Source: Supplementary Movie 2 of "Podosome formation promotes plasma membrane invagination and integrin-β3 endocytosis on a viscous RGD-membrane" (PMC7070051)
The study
The authors place rat embryonic fibroblasts (REF52) on a fluid supported lipid bilayer carrying the integrin ligand RGD. On it the cells gather RGD into micron-sized adhesion clusters and can form podosomes, adhesions with an F-actin core and a surrounding ring containing integrin. The authors ask how integrin-β3 is handled at these sites.

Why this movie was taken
To follow F-actin and the RGD ligand together in one living cell, at the adhesion plane and above it. No drug or knockdown is mentioned. Four greyscale panels, left to right: F-actin at 0 µm (the adhesion plane), then RGD at 0, 1 and 2 µm above that plane. F-actin is shown by a fluorescent UtrCH probe (GFP in the figure legend, BFP2 in the movie legend). RGD is seen through the Cascade Blue-labelled neutravidin that links it to the bilayer. A white box marks the same example site in every panel. One frame every 20 s; the clock runs from 0 to 660 s. Scale bar 5 µm.

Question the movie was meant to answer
How do the F-actin and RGD signals at adhesion sites change over time, and does the RGD signal behave differently at the three heights?

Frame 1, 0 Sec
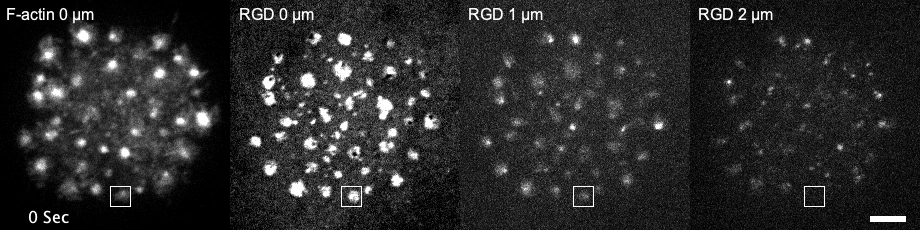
This fibroblast is gripping a fluid bilayer, where integrins bind RGD but the laterally mobile lipids offer little resistance to sideways pulling. Earlier work on such membranes shows that bound integrins gather RGD into clusters, and that these can become podosomes: Arp2/3-driven F-actin cores that push against the membrane, ringed by integrins and adaptors such as talin and vinculin. The movie asks whether RGD stays in the bilayer as actin changes, or is carried upward with the integrin.

The cell is already spread and roughly round, with dozens of adhesions in different states. UtrCH marks many compact F-actin foci, strongest toward the periphery, above a weaker actin meshwork. RGD is concentrated in micron-sized clusters across the adhesion plane, and a few have dark centres, as expected where a core excludes integrin–ligand complexes or where ligand has been removed; one frame cannot separate these. Some RGD already appears at 1 and 2 µm. The small, sharp spots at 2 µm suggest ligand lifted on membrane folds or internalised, although out-of-focus light probably contributes to the hazier 1 µm signal. The boxed site has a bright RGD cluster and modest F-actin, with faint RGD at 1 µm and essentially none at 2 µm, so its ligand still lies mostly in the bilayer.

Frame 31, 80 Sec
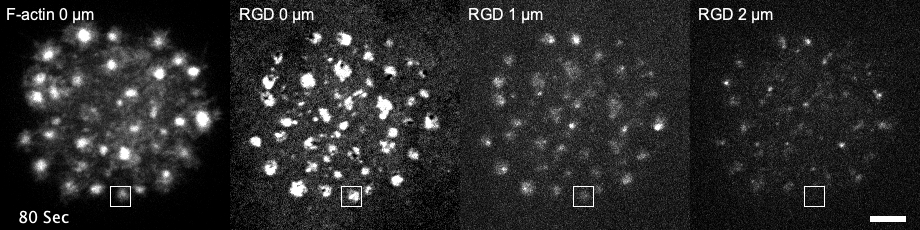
Individual podosome-like sites are remodelling their actin much faster than the cell rearranges its gathered ligand. Over 80 s most UtrCH foci hold their positions, but they change independently. A small central focus sharpens and brightens steadily, while a larger core over an inner RGD cluster broadens. In a group of three near one edge all the cores are still bright, although one is becoming less compact. This site-by-site behaviour suggests local shifts in the balance of Arp2/3-driven assembly and filament disassembly rather than a cell-wide contraction, although UtrCH reports only net F-actin.

RGD clusters in the bilayer largely keep their places and outlines, including most of the dark-centred ones, so integrin–ligand assemblies can outlast short-term changes in actin. The 1 µm haze is also steady. At 2 µm several small spots persist while fainter ones vary near the noise, so new uptake cannot be claimed. At the boxed site, F-actin becomes slightly rounder, brighter and more compact, perhaps an early core, but RGD remains in the bilayer and none is evident at 2 µm.

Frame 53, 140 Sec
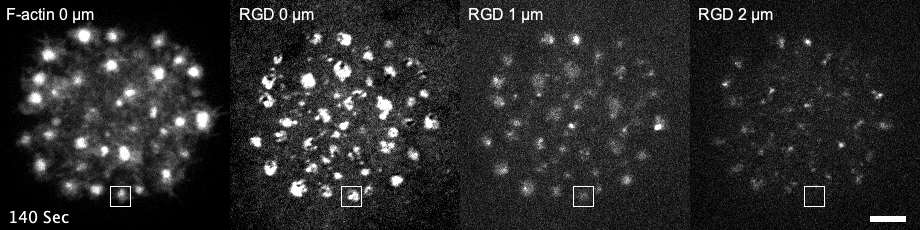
The boxed adhesion is now gathering F-actin into a compact focus, as expected if branched assembly is building a podosome core. UtrCH tightens there by 100–120 s and is clearly brighter and sharper at 140 s, about half again its starting peak. Its RGD cluster becomes notched on one side over the same interval. A growing core may be displacing integrin–ligand complexes, or some ligand may be leaving the bilayer. The site shows no clear gain at 1 µm and none at 2 µm, so uptake there is not yet supported.

Elsewhere, a focus near the cell centre fades steadily while its stronger neighbours persist, and one core in the group of three near an edge also loses its bright centre, so net actin disassembly is local. Beneath a small, strengthening actin focus toward one side, an RGD cluster seems to acquire a dark centre, consistent with exclusion by a core, though removal could look the same. Above the inner cluster with the broad, strong core, the 1 µm haze sharpens by 120–140 s as bilayer RGD thins beneath the actin, an early hint that ligand can rise where a core is well developed. Most other clusters and elevated spots stay in place.

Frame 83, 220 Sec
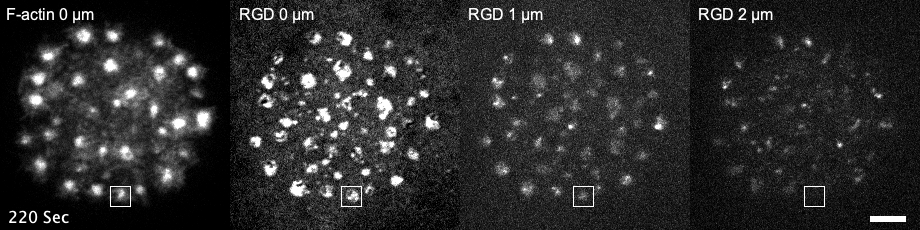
Several podosome-like sites are now losing or reorganising F-actin while others gain it, so turnover remains local. One large central focus hollows out: it becomes mottled by about 160 s, shows a dark hole by 180–200 s, and by 220 s is a weaker ring beside a small bright remnant. Filaments may be depolymerising from the core's middle, or a membrane fold may be displacing them. Without a clear RGD rise above it, I cannot favour the fold. A neighbouring core dims and broadens, while another focus strengthens by 180 s and holds.

The boxed site keeps building its actin core, which spreads and brightens to 220 s, and the notch in its RGD deepens into a dark pit by 200 s. The 1 µm signal is at most slightly brighter and none is evident at 2 µm, so growth of the core is not yet matched by obvious uptake. The inner cluster with the broad core is further along: its actin peaks around 140–180 s, and an RGD spot becomes distinct at 2 µm by 200–220 s above the sharpened 1 µm signal, as if ligand were being drawn upward. Near one peripheral actin focus, a small RGD spot at 1 µm also sharpens by 180 s and persists. Most bilayer clusters barely change, showing again that gathered ligand outlasts actin remodelling.

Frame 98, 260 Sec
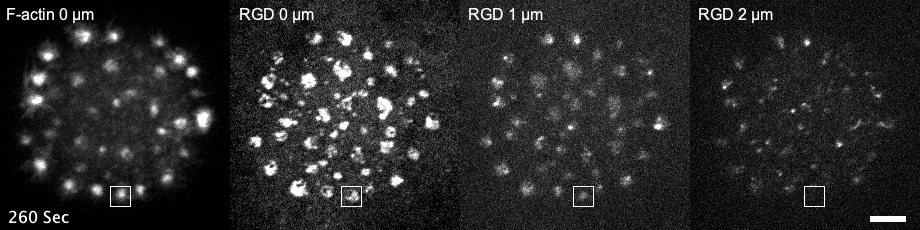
F-actin drops abruptly across the middle of the cell, a departure from the site-by-site turnover so far. Central podosome-like cores are still bright at 240 s, but by 260 s they have lost roughly 40% of their UtrCH signal and the meshwork between them about a quarter to a third, while most peripheral cores barely dim. A shared signal, such as altered contractility or a calcium pulse, could tip central actin toward disassembly; in other cell types calcium influx dissolves cortical actin within seconds and the loss reverses within minutes (PMC5140269). RGD in the same plane stays almost as sharp and bright, which argues against a focal slip of the whole stage, but an artefact confined to the actin channel remains possible.

Most RGD clusters under the dimmed cores barely change, so gathered ligand does not disperse when core actin falls. The inner cluster whose ligand had reached 2 µm is an exception: as its strong core dims, its 2 µm spot weakens while the 1 µm signal becomes brighter and elongated, suggesting that ligand held high there has sunk. At 2 µm, a small central spot appears at 240 s beside an older one and persists, possibly ligand on a moving vesicle or membrane fold.

The boxed core brightens to 240 s and holds at 260 s, over bilayer RGD that is thinning around its dark pit, still without ligand at 2 µm.

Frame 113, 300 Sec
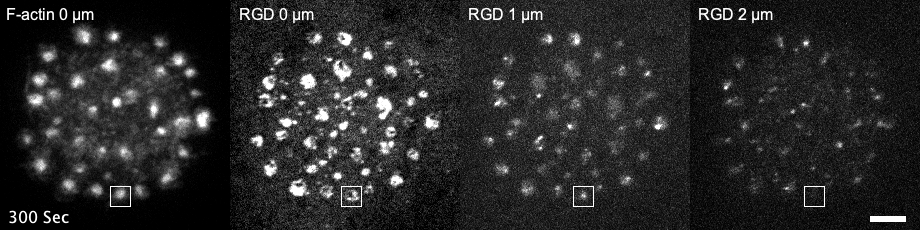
Central podosome-like cores are regaining F-actin, but gradually and unequally. At the same sites the typical core climbs from about 60% of its 240 s signal to about 80% by 300 s, and the meshwork refills with it, while peripheral cores soften slightly and the edge spikes fade. A few formerly strong central cores stay much weaker. Stepwise refilling over 40 s, with bilayer RGD steady in the same plane, fits rapid net disassembly followed by reassembly at least as well as a focus shift, although an artefact in the actin channel is not excluded. One small central core becomes especially bright and compact by 300 s, and the RGD cluster beneath it opens into a ring, consistent with podosome formation.

RGD is moving at particular sites. Above the inner cluster whose strong core collapsed at 260 s, the 1 µm signal resolves into paired bright spots by 280 s and persists, while its 2 µm signal fades away by 300 s. Ligand there seems to settle lower when the core weakens, without returning fully to the bilayer. At the boxed site, RGD shows a darker centre beneath its lasting actin core at 280 s, and a small spot at 1 µm brightens at 280 s and again at 300 s, with nothing clear at 2 µm. Integrin may be carrying ligand up on a membrane fold or bud here. Most bilayer clusters remain in place.

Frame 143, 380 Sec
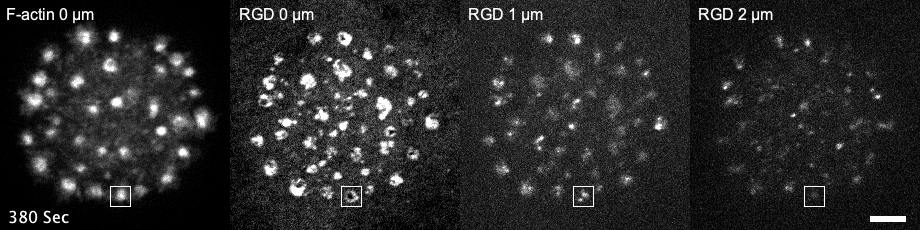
The boxed adhesion has now become podosome-like: its RGD opens into a ring around a dark centre by 320 s and stays that way to 380 s, while its F-actin core grows by about a quarter. RGD left in the bilayer at the site has fallen to roughly 60% of its starting level. Over the same period the spot at 1 µm is bright, strongest at 320–340 s, and looks like two or more spots at 380 s. Because ligand appears above the site as the bilayer signal hollows out and falls, exclusion by the core alone is now less convincing. Integrin is probably drawing some RGD upward on a membrane bud or invagination, which may be dividing. At 2 µm there is at most a faint haze from 360 s, so neither deep transport nor scission is shown.

Elsewhere, the paired 1 µm spots over the inner cluster persist above its weakened core, so lifted ligand can remain near its adhesion for over a minute. The bright central core keeps growing above its own RGD ring, which loses more bilayer signal. Central actin cores stay sharp, with no second collective dimming, although a broad focus beside the brightest core fades locally. Most RGD clusters hold their positions.

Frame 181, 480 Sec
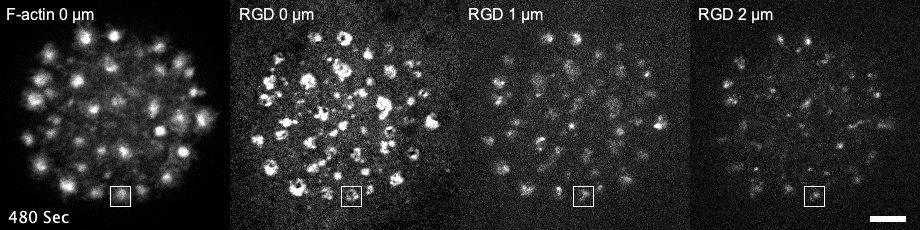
RGD at the boxed podosome now reaches higher into the cell, as expected if integrin-bound ligand is being drawn inward. The paired spots at 1 µm are bright at 400 s, then weaken. The 2 µm haze tightens into a discernible spot by 420–440 s and keeps brightening to 480 s. This order fits ligand moving up on a deepening invagination or bud, and out-of-focus light alone would not brighten 2 µm while 1 µm dims. Detachment is still not shown. The bilayer RGD keeps its ring, while the F-actin core is strongest around 400–420 s and weaker by 480 s, so core disassembly may accompany the inward movement.

A second site repeats part of this sequence. The formerly brightest central core, which sits over an RGD ring, fades progressively from 420 s as the 2 µm RGD above it brightens and spreads from 400 s; a compact neighbour persists, so net actin disassembly remains local. Near one edge, an RGD rod at 2 µm that was short in the first frame stretches to about 3 µm at 400–440 s, possibly a membrane tubule or aligned vesicles. Most other bilayer clusters stay in place.

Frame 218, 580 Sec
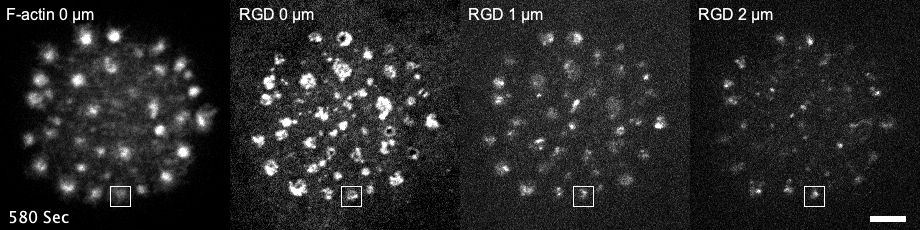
The boxed podosome is taking its actin core apart while its ligand stays raised inside the cell. UtrCH loses its compact peak there by 520 s and leaves only a diffuse patch by 580 s. RGD at 2 µm continues to brighten to 560–580 s, with signal also strong at 1 µm. Raised ligand therefore outlasts the core and still accumulates as the core falls, perhaps because integrin–RGD sits in a bud or vesicle that no longer needs the core's actin. In the bilayer the ring closes by 560–580 s, as expected if ligand refills the space the core occupied, but total RGD there remains only about half its starting level. The continued 1 µm signal leaves a connection to the bilayer possible.

The fading central core disappears into the meshwork by 540 s and its RGD ring also refills; above it the 2 µm signal weakens while 1 µm brightens, so ligand can sink again after core loss. Elsewhere, a small RGD ring gains a sharp dark hole by about 520 s directly beneath a compact, strengthening actin core, as a nearby ring already has. Exclusion by the core fits these sites, but the falling RGD in the surrounding ring suggests removal too. The 2 µm rod near one edge breaks into two spots around 520–540 s and shows a curve by 560–580 s, which could be a flexible tubule or moving vesicles.

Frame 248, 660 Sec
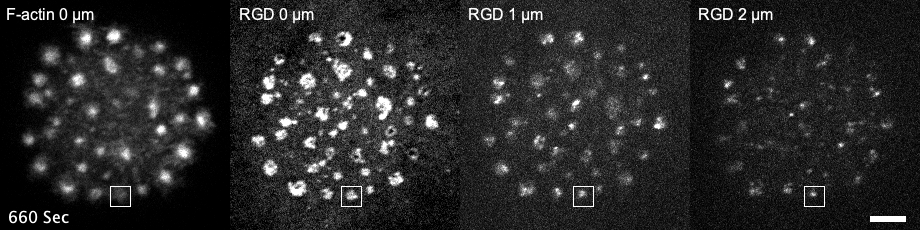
The boxed adhesion has finished dismantling its actin core: the diffuse UtrCH patch sinks almost to the level of the surrounding meshwork by 620 s and does not recover by 660 s. Its RGD remains at all three heights. The bilayer cluster stays filled in and gains a little signal, reaching about 60% of its starting level, so some ligand may be gathering again now that the core is gone. The 2 µm spot stays in place, bright to 640 s and slightly smaller at 660 s. A sustained core is therefore not needed to hold ligand inside, but a vesicle cut free from the membrane is still not demonstrated.

Another site now seems to be at an earlier stage: over the small ring whose bilayer RGD has thinned around a dark hole, the actin core remains strong and RGD at 2 µm rises by 640–660 s. Near one edge, the curved 2 µm structure disappears by 600 s, and short segments and spots follow at 620–660 s. A tubule may be moving through the plane or fragmenting, so aligned vesicles remain possible. Most other cores and RGD clusters persist. Across the movie, at the boxed site, core assembly and RGD notching come first, then signal at 1 µm and later 2 µm, and core loss comes last. That order fits integrin-linked ligand uptake at a podosome.

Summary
On a fluid bilayer, integrins gather mobile RGD into clusters, and some sites build F-actin podosome cores. In this fibroblast, actin cores strengthen, fade or hollow out independently within minutes, while most RGD clusters stay in place for 660 s. One event is shared: between 240 and 260 s central cores lose about 40% of their F-actin signal, then regain much of it over about 80 s, some incompletely. RGD in the same plane stays steady, so rapid disassembly and reassembly is plausible, but an actin-channel artefact is not excluded.

The boxed site starts as an RGD cluster with modest, diffuse actin. Its core tightens from 80–120 s and is compact by 140 s as the RGD becomes notched. RGD brightens as a spot at 1 µm from 280–300 s, and the bilayer cluster forms a ring by 320 s. The core is strongest around 400–420 s, and RGD forms a spot at 2 µm by 420–440 s that keeps brightening to 560–580 s. The core loses its compact peak by 520 s and is nearly gone by 620 s; the ring closes by 560–580 s, with bilayer RGD down to about half. RGD remains at all three heights at 660 s. Integrin probably carries ligand inward on a membrane bud or invagination; integrin itself is not labelled here, but on similar membranes internalised RGD-neutravidin travels with integrin-β3 in Rab5 vesicles (PMC4846324).

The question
The movie answers this largely for the boxed site. F-actin rises and falls, whereas RGD falls in the bilayer and rises above it. The three heights differ in timing: bilayer RGD notches from 80–140 s, declines and opens into a ring by 320 s; 1 µm is half-way up at about 300 s and strongest at 340 s; 2 µm is half-way up at about 440 s and stays high as the core disassembles. The 2 µm rise while 1 µm weakened argues against simple out-of-focus light. Frames at 0, 140, 300, 440, 580 and 660 s show this sequence. At least two inner sites also combine a strong core, hollowed or thinned bilayer RGD and a 2 µm rise, and across the cell clusters with more actin tend to lose more bilayer RGD. Many other clusters barely change, although the brightest are near display saturation, which can hide small losses, and some have elevated RGD from the start. Neither vesicle scission nor a requirement for actin is shown.

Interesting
1. Some RGD holes look darker than the surrounding bilayer, most clearly one beneath a compact core from about 520 s. The boxed hole is not convincingly darker than bilayer. Cores may press out the neutravidin layer, or bilayer itself may be removed. Moderately sure of the holes, unsure of the cause. Test with a separate lipid dye, photobleaching recovery and Arp2/3 inhibition.

2. At two inner sites ligand seems to sink when the core is lost. At one, a strong core and a 2 µm spot by 200–240 s give way, after the core dims at 260 s, to paired 1 µm spots that persist; at the other, 2 µm signal weakens and 1 µm brightens as the core disappears by 540 s. The boxed site instead keeps its 2 µm spot. Core actin may hold an invagination up until it is cut free. Fairly sure of the signals, unsure of the mechanism. Test by imaging dynamin, BIN1, clathrin and integrin-β3 with actin, then inhibiting each pathway.

3. The central actin drop at 260 s resembles the brief calcium-driven loss of cortical actin seen in other cells (PMC5140269). Sure of the signal drop, low confidence in the cause. Test with a calcium reporter and a second actin marker at shorter intervals.

4. Near one edge, a short RGD rod at 2 µm, present from the start, stretches to about 3 µm by 400–440 s, breaks and curves at 520–580 s, then gives way to segments and spots. This could be a membrane tubule moving or fragmenting. Low to moderate confidence. Test with faster volumetric imaging, a membrane dye and microtubule disruption.

